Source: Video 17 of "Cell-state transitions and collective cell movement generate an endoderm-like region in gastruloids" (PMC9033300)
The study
The authors grow 3D aggregates of mouse embryonic stem cells (gastruloids) in Activin and FGF, with a pulse of the Wnt agonist Chiron from 48 to 72 h after plating, and follow cell identity, cell contacts and cell movement to study how germ-layer territories, in particular endoderm, are established.

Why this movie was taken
It is part of the analysis of cell movement inside the aggregate. One gastruloid of the T-Bra-GFP reporter line (GFP not shown here) was filmed live by two-photon microscopy near its midplane. Sulforhodamine B (SRB) in the medium marks extracellular space and cell contours; here contours look dark and cells pale, so the grey scale appears inverted. Very bright SRB signal may also be dead cells or vesicles. Arrows are the local velocity field from optical flow on SRB, after registration to remove rapid whole-aggregate rotation and translation. Arrow colour seems to follow direction (blue upward, red downward), but no key is given. Single panel; the clock starts at 78 h; frames in such recordings were 2 to 4 min apart. Scale bar 50 µm.

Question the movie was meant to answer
How do cells move in different parts of the aggregate over time, and is there any coordinated pattern?

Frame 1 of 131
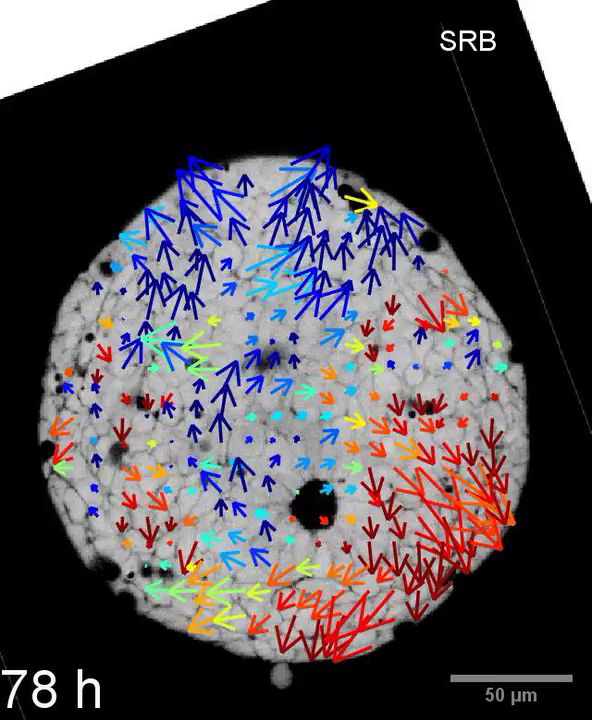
This gastruloid is a solid ball of mouse embryonic stem cells, about 200 µm across, filmed six hours after its Wnt-activating Chiron pulse ended. From other work, such a pulse raises the primitive-streak gene T/Brachyury, whose expression settles at one pole (PMC5702072). The reporter is hidden here, but a companion recording of this same gastruloid shows Brachyury still widespread; the test is whether cells move independently or as a coordinated tissue.

For now the aggregate is nearly round, with no elongating tip. Its cells are tightly packed, and SRB outlines thin, mostly continuous seams. Away from the centre, elongated cells point radially at an SRB-filled cavity nearly 20 µm wide, and a fainter SRB patch lies nearer the centre. This looks like a rosette around a lumen, as polarised embryonic stem cells can build (PMC3991392), and its cells are low in Brachyury in the companion view. Smaller SRB bodies near the rim may be fluid pockets or dead cells.

Motion is already locally shared. Neighbouring cells in one cap head outward together, those on the roughly opposite flank move outward the other way, and much of the core is slower and more mixed. This could be early stretching or circulation, but a single velocity estimate could also carry swelling or leftover rotation, so persistence will be the real test.

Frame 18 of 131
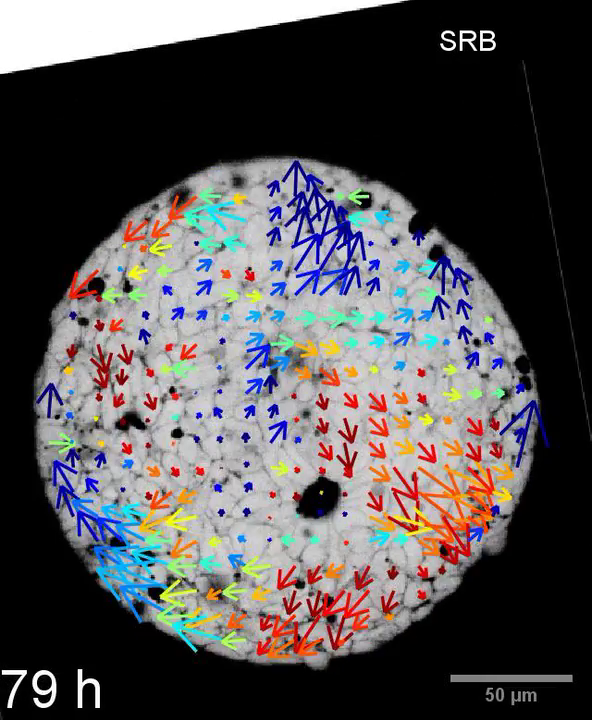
Groups of neighbouring cells keep moving together for about an hour, so the motion looks more like tissue flow than independent jostling, although smoothing in the flow estimate could add to this persistence. One stream still climbs toward the top cap and another, weakening, pushes toward the lower right flank, but the pattern is being reorganised. The cap stream has narrowed, and cells on its left now turn sideways and down along the rim. Cells at the lower left and upper right margins increasingly move up along the surface.

These two margins run in opposite senses around the ball, which leftover rotation alone cannot explain. The aggregate's section area grows by only about 5% and it does not elongate, so simple swelling or stretching is also less likely. Cells reaching the surface are probably being diverted along it or out of the plane, as in recirculation, but no closed loop is visible. The cells remain tightly packed. The SRB-filled cavity and the radially arranged cells beside it stay almost still while streams pass on the outer side, so this rosette probably holds together as a unit. The cavity looks slightly smaller, perhaps because the focal plane shifted.

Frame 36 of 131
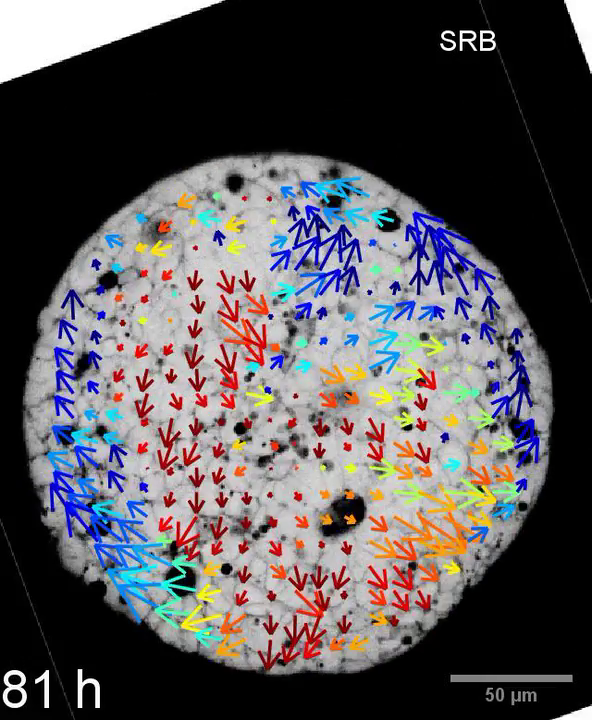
The gastruloid's cells are organising into a recirculating flow. The core, where many cells were slow or drifting upward near 79 h, has gradually turned downward, and by 81 h a broad stream fills the middle and left-centre. Cells along both flanks meanwhile climb the surface, on the left over a longer stretch than before. Two roughly mirrored rolls of opposite sense are emerging. On the right, surface cells bend inward near the top, but the upper-left margin stays slow and an outward stream persists inside the upper right, so neither loop is cleanly closed.

The SRB-filled cavity shifts about 10 µm along its local arrows, supporting real tissue transport. The section area grows by about a tenth while the outline stays round, so cells are probably also multiplying, but even swelling cannot produce opposed streams. Uneven surface tension could pull surface cells toward one pole while the core returns; directed crawling is an alternative. In the companion view of this gastruloid, Brachyury is by now already weaker toward the top, where the surface cells head, than at the bottom pole.

SRB-filled spots also accumulate in the core, and a larger body appears at lower left: probably fluid pockets, vesicles or dying cells, or deeper structures brought into the plane.

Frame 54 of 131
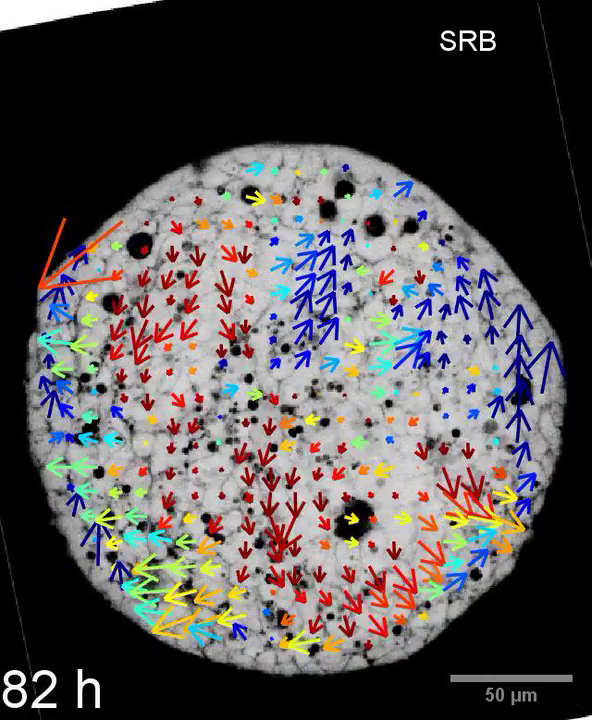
The gastruloid keeps circulating, but its two rolls become unequal. Descending cells still fill the left-centre and lower core, spread outward at the lower right, and join surface cells climbing the right margin, so the right-hand roll has persisted for about another hour. On the left, surface cells climb strongly just after 81 h, then slow and turn more directly outward. That flank hardly bulges, so its cells probably turn out of the plane, or the roll's axis has tilted.

In the upper half, a rising stream now runs beside the descending one. Neighbouring groups must shear past each other there, which suggests a tissue fluid enough to exchange contacts while staying closely packed. This makes the earlier picture of two mirrored rolls too simple. Uneven surface tension remains possible but untested here.

The aggregate becomes slightly angular without clear elongation. Small, rounded SRB-filled spots multiply, especially in the core, probably vesicles, fluid pockets or dying cells. The isolated huge arrow at the upper-left rim is probably an edge-tracking error.

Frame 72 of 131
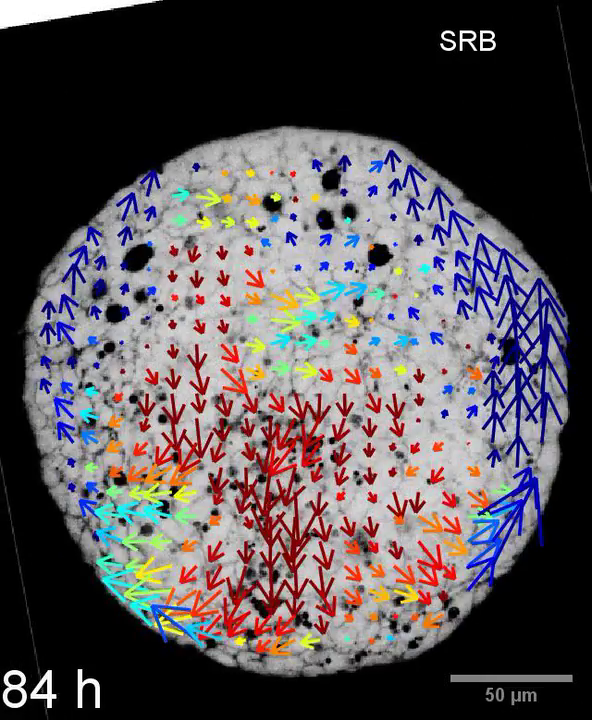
The gastruloid's cells settle back into two opposed rolls, now stronger. The descending stream intensifies and widens through the lower core, splits at the bottom pole and feeds both flanks. Right-flank cells climb vigorously almost to the top cap, while left-flank cells, stalled around 82 to 83 h, resume climbing to the upper left. There, a weak inward turn leads back into descending cells, so the left roll is nearly closed in this plane.

The rising inner stream that made two rolls seem too simple swings sideways and fades, so it was a passing disturbance. Small SRB-filled bodies now lie more toward the lower pole, consistent with descending tissue carrying them. The rosette's SRB-filled cavity also moves toward the lower pole, shrinks and fades to a faint remnant. Its lumen is probably closing as the tissue around it is sheared, though it could also be leaving the plane.

Converging surface streams with a central return would fit higher surface tension toward the top, because a surface is pulled toward its tenser side, but tension is not measured here. The outline changes little, so the flow mostly recirculates cells without yet elongating the aggregate.

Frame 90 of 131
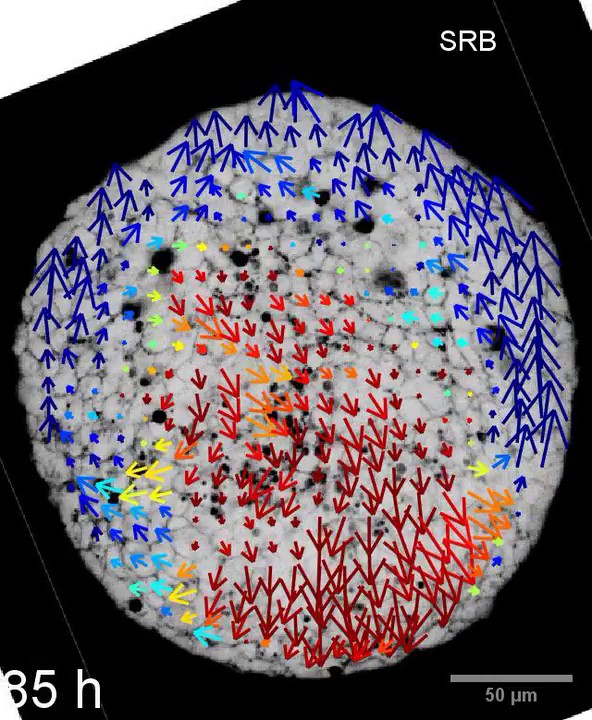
The gastruloid's rolls now feed a flow that also begins to stretch it. Cells under the top cap, slow and mixed near 84 h, are joined by streams converging from both flanks and by 85 h push outward together. The core still descends, so cells separate along this axis from a slow zone in the upper third. Just below that zone, cells from both flanks edge inward, and an SRB-filled body on the left drifts with them.

The right roll persists, but its descending limb has swung toward the lower right, where cells that were turning up the flank now press outward. The left roll still turns, but its inward turn now lies deeper.

The cap becomes more domed beside a slight left shoulder, and the aggregate lengthens by about 6% along the flow axis while widening by about 3%. This qualifies the earlier reading of mostly recirculation: surface cells are probably piling up at the pole, as in early elongation. The section area rises by nearly a tenth, so growth probably contributes too. In the companion view of this gastruloid the outward-moving cap is poor in Brachyury, which is retained in the lower half, so surface cells are heading away from the Brachyury-rich side.

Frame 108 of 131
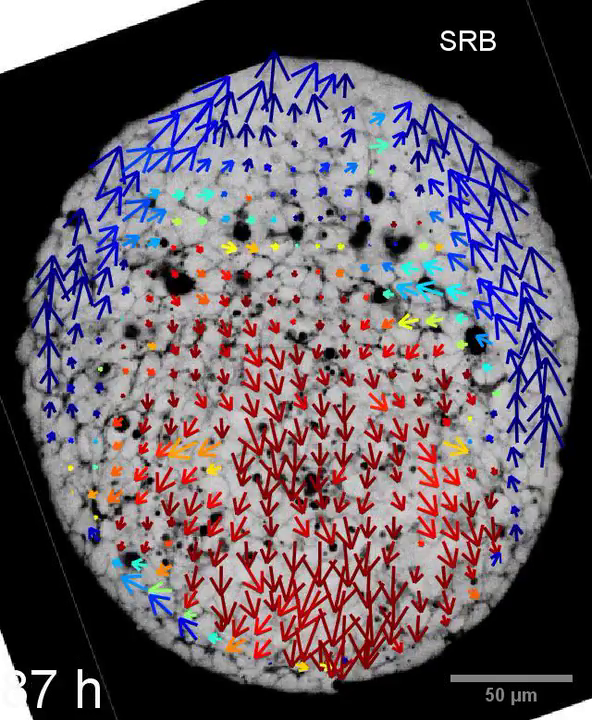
The gastruloid now stretches and recirculates at once. Between 85 and 87 h it lengthens by about 9% along the flow axis while its width hardly changes. Growth could supply the volume, but uniform growth would also widen it, unless the focal plane shifted.

The descending core, earlier skewed to the lower right, broadens and recentres. Outward pressing at that flank fades, and a thin margin of surface cells climbs there. On the right, climbing cells turn inward below the slow zone and join the descent, nearly closing that roll, and an SRB-filled body at the turn drifts a few micrometres inward. The left return is weaker, and lower-left climbing shrinks to a thin margin.

Upper-left surface cells stream toward the pole and the shoulder fills into a smooth dome, so surface flow is probably feeding the cap. Larger SRB-filled bodies line the slow zone, perhaps retained where flow stalls, as fluid pockets or dying cells. SRB-filled seams between cells widen in the middle of the aggregate, while the cap stays tightly packed. Convergence below the cap resembles convergent extension, which crawling plus differential adhesion can produce in simulated gastruloids (PMC10866519), but cell intercalation is not resolved here.

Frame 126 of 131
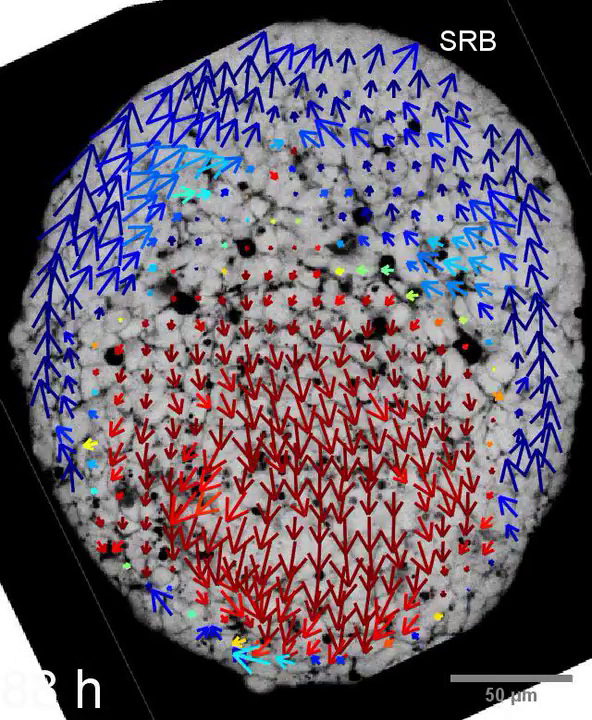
The gastruloid keeps recirculating while it stretches, and its two rolls become more equal. Left-flank surface cells climb in a thicker stream along the upper flank than at 87 h and turn inward below the cap. This restores the weak left return, opposite the persistent right-hand turn. A large SRB-filled body at the right boundary between rising and descending cells hardly moves, as expected near a roll's slow centre.

The descending core widens, but on its lower left cells now bend toward the bottom pole instead of fanning outward. The lower flanks are slow and mixed, so neither loop closes there in this plane.

Just below the cap, SRB-filled seams between cells widen markedly and join into a network, without the image losing sharpness. Contacts there are probably loosening, perhaps because tissue flows away on either side.

Most of the cap now moves outward, and the aggregate lengthens by about 5% while widening by roughly 2%. Growth therefore probably contributes alongside flow-driven stretching, though the straight upper-left and lower-right edges look cropped by the imaging field, limiting shape measurement. Tension-driven surface flow fits this persistence, but so could coordinated crawling.

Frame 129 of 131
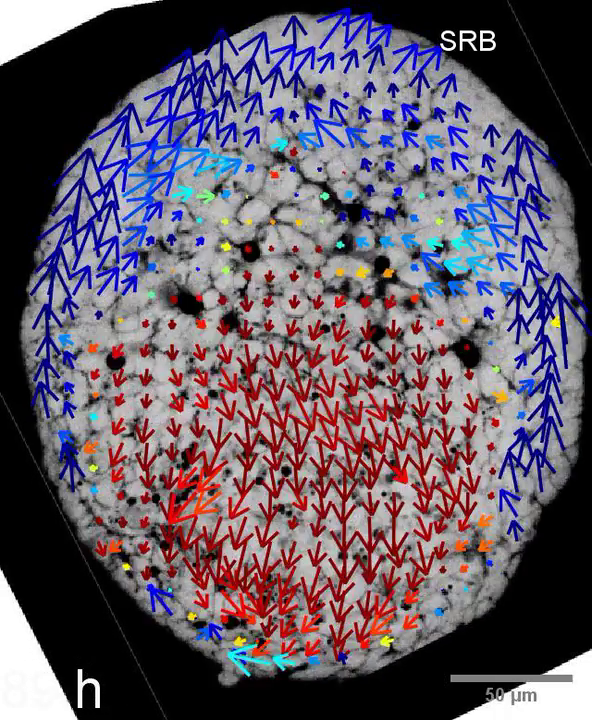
The gastruloid keeps its circulation almost unchanged to about 89 h. Both flanks still climb toward the cap, turn inward below it, and return through the broad descending core. Such a steady pattern suggests a sustained driving force rather than brief coordination between neighbours, although this interval is short and temporal smoothing of the flow estimate could exaggerate the steadiness.

Large SRB-filled bodies along the slow zone and at the flow boundaries move only a few micrometres, as expected where opposing flows nearly cancel. Below the cap the loosened network of SRB-filled seams persists, and one channel at its upper right opens further, so the widening was not a brief flicker. The zone as a whole does not loosen measurably more.

The left-flank bulge flattens and the outline changes by only about 1%, too little in so short a time to say anything about growth or stretching. A small rim protrusion at the bottom pole shifts leftward, matching nearby arrows, though residual rotation could explain it.

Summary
This gastruloid changes from a nearly round ball with patchy motion into an elongating aggregate with organised internal circulation. At 78 h, neighbouring cells already move together, but groups in the cap and opposite flank head outward while much of the core is slow, and a rosette of radially arranged cells surrounds an SRB-filled cavity. By 81 h core cells descend and flank cells climb, forming two opposed, incomplete rolls. The left roll falters around 82 to 83 h. By 84 h both are stronger, the core stream splits at the lower pole and feeds the flanks, and the cavity has shrunk and faded.

From about 85 h, surface streams increasingly feed an outward-moving cap while the core still descends. Cells therefore part across a slow zone beneath the cap, where seams widen by 88 h. The section area grows throughout, by more than half in all. Until 84 h the aggregate stays round; afterwards nearly all the gain is in length, making it nearly a fifth longer than wide. Growth supplies material and flow probably helps direct it. Higher surface tension toward the cap could drive the circulation, but coordinated crawling also fits, and neither is measured here. Hours follow this movie's clock; a companion recording of the same gastruloid dates the last states about three to four hours later.

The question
The movie answers this clearly for this optical plane: cells move in a coordinated, region-dependent pattern. Flank cells climb toward one pole and core cells return toward the other, as two counter-rotating rolls. They emerge by frame 36, strengthen by frame 72 and persist in frames 108 and 129, when the cap also pushes outward. Opposed flanks rule out leftover rotation as the sole cause, and displacements measured on the companion recording without arrows show the same opposed flow, clearest from frame 72. The answer is only partial for three-dimensional flow and cause: the rolls do not close everywhere in one plane, single cells are not tracked, and this is one gastruloid. Identity is hidden here, but the companion view shows Brachyury fading from the cap and kept in the lower half, so surface cells flow away from the Brachyury-rich side.

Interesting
1. Circulation and Brachyury asymmetry both precede clear elongation: rolls and a weaker Brachyury signal toward the future cap are present by 81 h, while stretching starts near 85 h along the same axis. Flow may help set the axis, or fate differences may drive the flow. The order is fairly certain here, causation is not. Blocking myosin before 81 h, or cutting the surface with a laser, while filming flow and Brachyury in several gastruloids would test it.

2. Cells below the cap lie in a slow zone where SRB-filled seams widen from about 86 to 88 h and stay wide, while the cap remains more tightly packed. The widening is fairly certain, because sharpness does not fall and the companion recording shows it too. Diverging flow may loosen contacts, or adhesion may fall there first. Volume imaging with labelled E-cadherin and Brachyury would separate these.

3. The rosette's cavity drifts toward the lower pole and nearly vanishes by 84 h, and its cells are low in Brachyury in the companion view. They may be an epithelial, less mesoderm-like island that the flow breaks up, but the cavity may simply leave the plane. Small SRB-filled bodies meanwhile multiply from about 80 h; they could be dying cells, vesicles or fluid pockets. Three-dimensional imaging with an apical marker, E-cadherin and a live caspase reporter would show whether the lumen closes and what the small bodies are.

